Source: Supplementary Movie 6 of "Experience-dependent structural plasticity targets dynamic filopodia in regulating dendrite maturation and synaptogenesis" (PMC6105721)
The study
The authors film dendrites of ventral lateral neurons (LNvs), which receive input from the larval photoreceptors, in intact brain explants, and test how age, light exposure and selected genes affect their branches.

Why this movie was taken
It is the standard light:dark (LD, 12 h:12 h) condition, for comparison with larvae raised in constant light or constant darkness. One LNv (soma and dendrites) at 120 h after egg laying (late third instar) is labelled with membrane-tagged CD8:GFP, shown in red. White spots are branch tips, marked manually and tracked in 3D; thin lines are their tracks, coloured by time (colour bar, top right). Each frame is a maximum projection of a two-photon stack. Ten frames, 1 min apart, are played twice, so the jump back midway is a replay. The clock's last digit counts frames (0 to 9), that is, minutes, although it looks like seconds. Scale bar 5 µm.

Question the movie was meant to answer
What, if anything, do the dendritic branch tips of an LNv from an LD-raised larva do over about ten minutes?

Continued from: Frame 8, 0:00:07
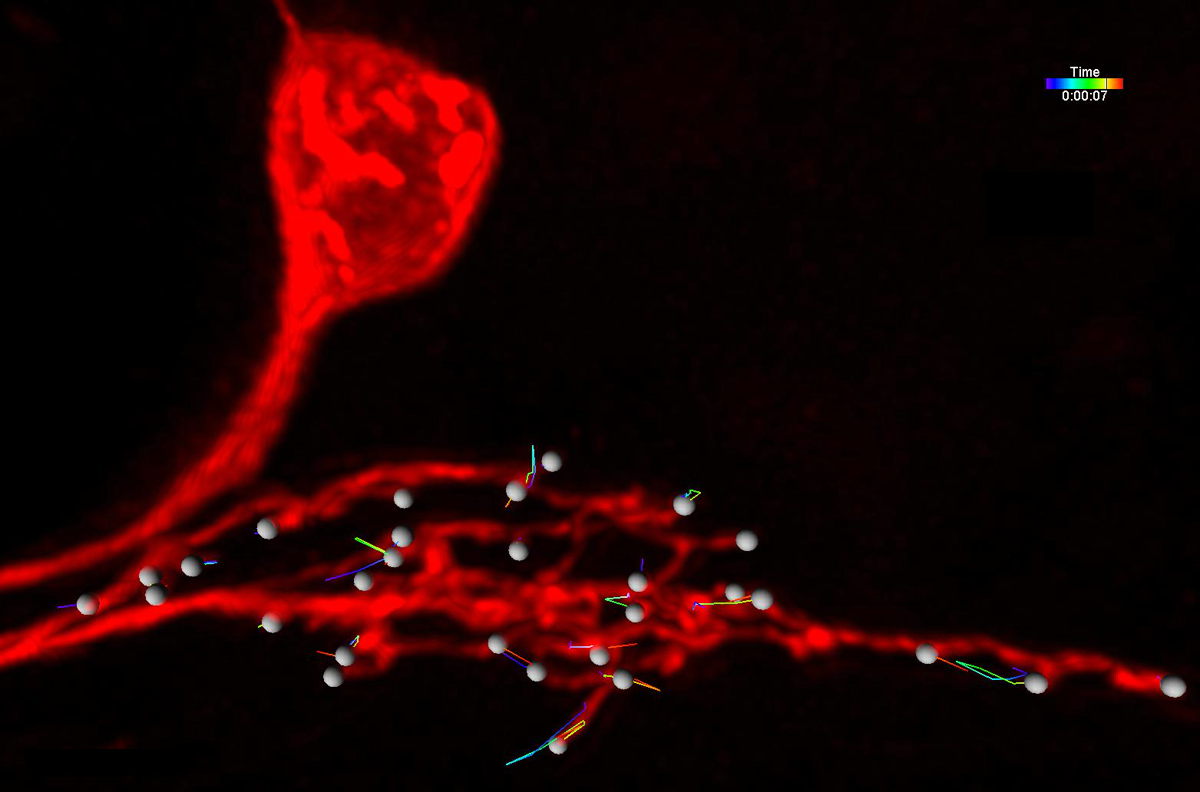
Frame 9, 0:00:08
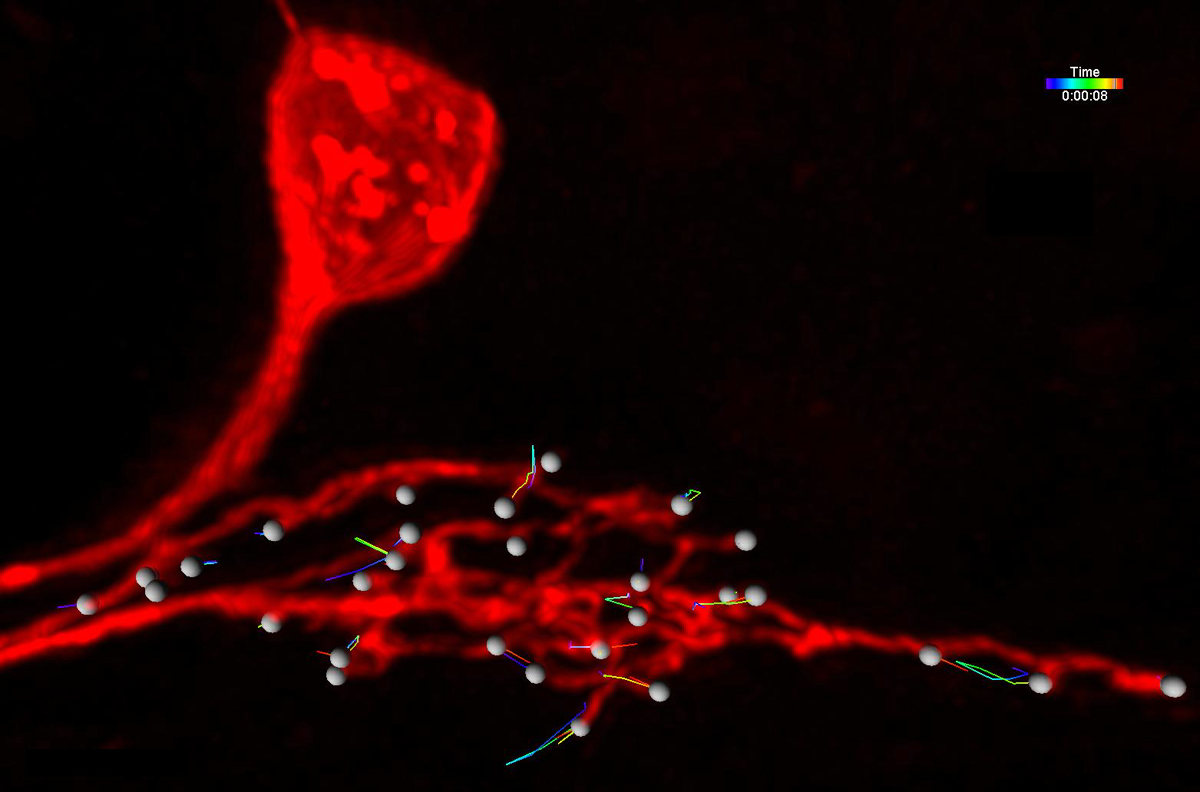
The LNv cuts short the dangling branch's second outgrowth. Its tip retracts about 1 µm, undoing most of last minute's advance, and the CD8:GFP-labelled process shortens back to a stub near its earlier resting point. This attempt lasted only one growth interval and reached less far than the first, so the twig is still unstabilised; actin loss or rearward pulling has probably overtaken assembly again.

Another tip, on the underside of the bundle, makes the largest move, about 1.3 µm distally. A short labelled process now reaches from the branch crossing to this tip, where there was none a minute ago, so a new length of twig has grown. The tip of the twig beside the uppermost shaft moves about 0.7 µm toward the bundle, on the opposite side of the shaft from its earlier excursion; faint membrane follows it. The tips on the long branch and beside the upper shafts, both active a minute ago, now hold, as do the main shafts.

A marker-rich spot appears where the neurite leaves view. It could be a membrane carrier, but cannot be linked to the earlier spot. Somatic clumps now look more compact, with focus change still possible.

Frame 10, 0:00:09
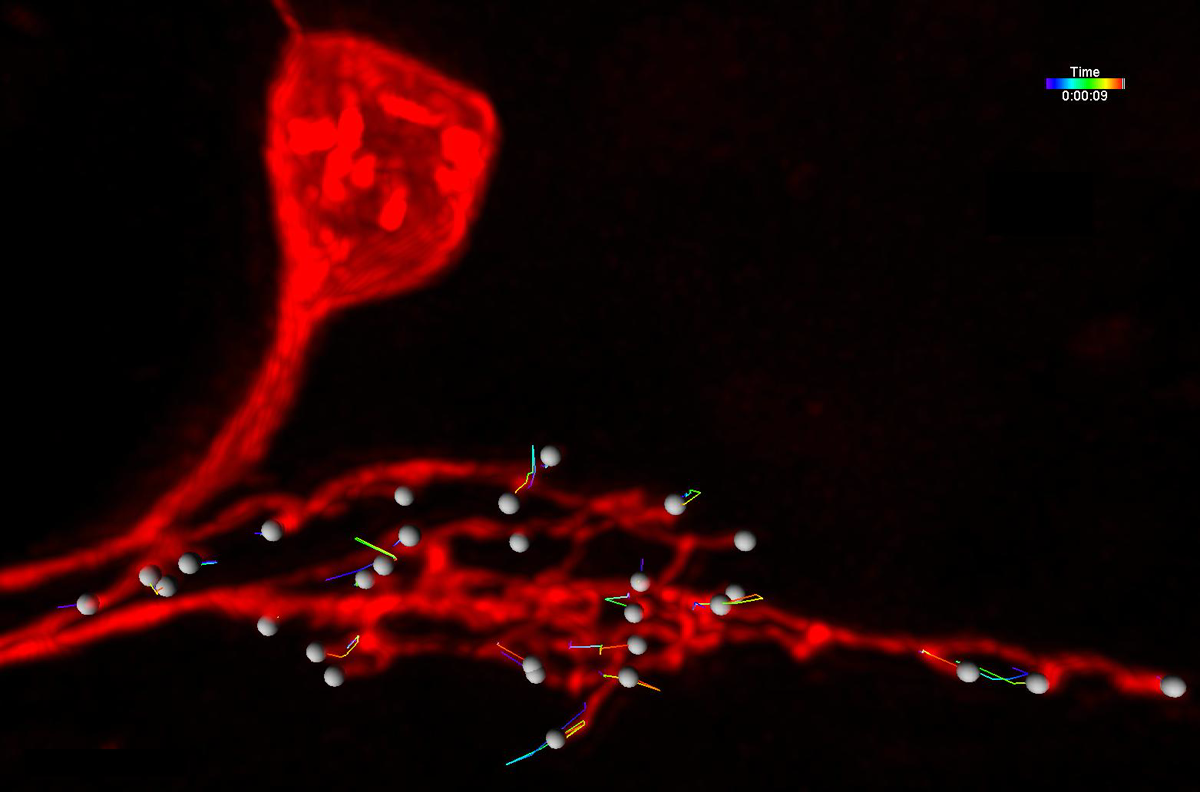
The LNv ends the movie still remodelling its tips, with several twigs reversing again. The dangling branch starts a third outgrowth, its tip regaining about 0.9 µm along the earlier path, so its stub remains competent to probe; renewed actin assembly is the likely motor. A second twig now grows on the long branch: a tip that had lain against the shaft moves out about 1.4 µm distally, with a CD8:GFP-labelled process angling away from the shaft behind it. The underside twig gives back 1.1 of the 1.3 µm it had just gained, its process shortening, and one in the distal bundle reverses by about 1.3 µm toward the soma side. Two tips in the lower bundle, one of them still until now, move about 1.3 and 1.5 µm distally, though overlap hides what they do.

Across the movie, tips mostly move in short bursts and several reverse, but a minority end 1–2 µm from where they began, while the shafts persist. This suggests a mature framework carrying unstabilised, exploratory twigs; links to light or synapses need the other conditions.

Somatic clumps become more elongated and the neurite spot disappears, by transport or focus change.

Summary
This LNv from an LD-raised larva carries a stable dendritic framework whose ends are remodelled minute by minute. The main shafts kept their layout throughout, and in any one minute only three to nine of the 29 marked tips moved 0.5 µm or more. Those moved 0.5–2.4 µm per minute in projection, in different directions and at different times, which favours local control. Eight tips stayed within 0.5 µm all along, while nine ended 1 µm or more from their starts.

The branch hanging below the bundle showed this best. It grew to about 3.5 µm from its start by 0:00:03, withdrew to a stub by 0:00:05, rested at 0:00:06, regrew at 0:00:07, shortened at 0:00:08 and began again at 0:00:09. CD8:GFP-labelled membrane followed its tip. A side twig on the long branch did the same: it grew back toward the arbor until 0:00:04 as a separate labelled strand and was withdrawn to the bend in its shaft by 0:00:07. A second twig grew from that branch at 0:00:09.

Actin turnover probably drives the tips and microtubules probably support the shafts, but neither was labelled. Sampling of partners is a plausible function that was not seen.

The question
In this late third-instar LNv, a subset of dendritic tips extends, retracts and reverses within ten minutes, while the framework and most tips change little from minute to minute. The movie answers this clearly for the existence of motility: the dangling branch lengthens at 0:00:02, is nearly withdrawn at 0:00:05 and is longer again at 0:00:07. Marking error is too small to explain it: in the companion constant-light movie, none of 16 tips moved more than about 0.4 µm in any minute.

It answers only partly how many tips grow or retract, because many lie against shafts and 0:00:00 versus 0:00:09 shows displacement, not always length. The companion constant-darkness neuron also had moving tips and the constant-light one almost none, but with one cell per condition, a single cell over ten minutes cannot establish what is typical or show an effect of light.

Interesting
1. The dangling twig regrew from the same stub along nearly the same path (0:00:05–0:00:09). The stub may retain actin regulators, or the surrounding neuropil may guide it. The regrowth is clear; the cause is a guess. Imaging an actin reporter with labelled photoreceptor axons, for longer and at seconds resolution, would test both.

2. The far end of the long branch crept outward by about 0.6 µm over the movie, without the reversals of other tips. This is probably not growth at the tip: the whole terminal stretch of shaft behind it moved by the same amount, while the start of the branch moved only about 0.1 µm. The shaft in between probably straightened or was stretched, as the soma also shifted about 0.2 µm the other way. Confidence is moderate. Measuring segment lengths in 3D against landmarks in neighbouring tissue would separate stretch from lengthening along the shaft.

3. Marker-rich clumps in the soma looked different every minute, and spots appeared briefly in the neurite, suggesting mobile secretory membrane. Confidence is moderate to low because focus shifts could contribute and no spot could be followed. Golgi and ER markers, fast volumetric imaging and microtubule disruption would test it.

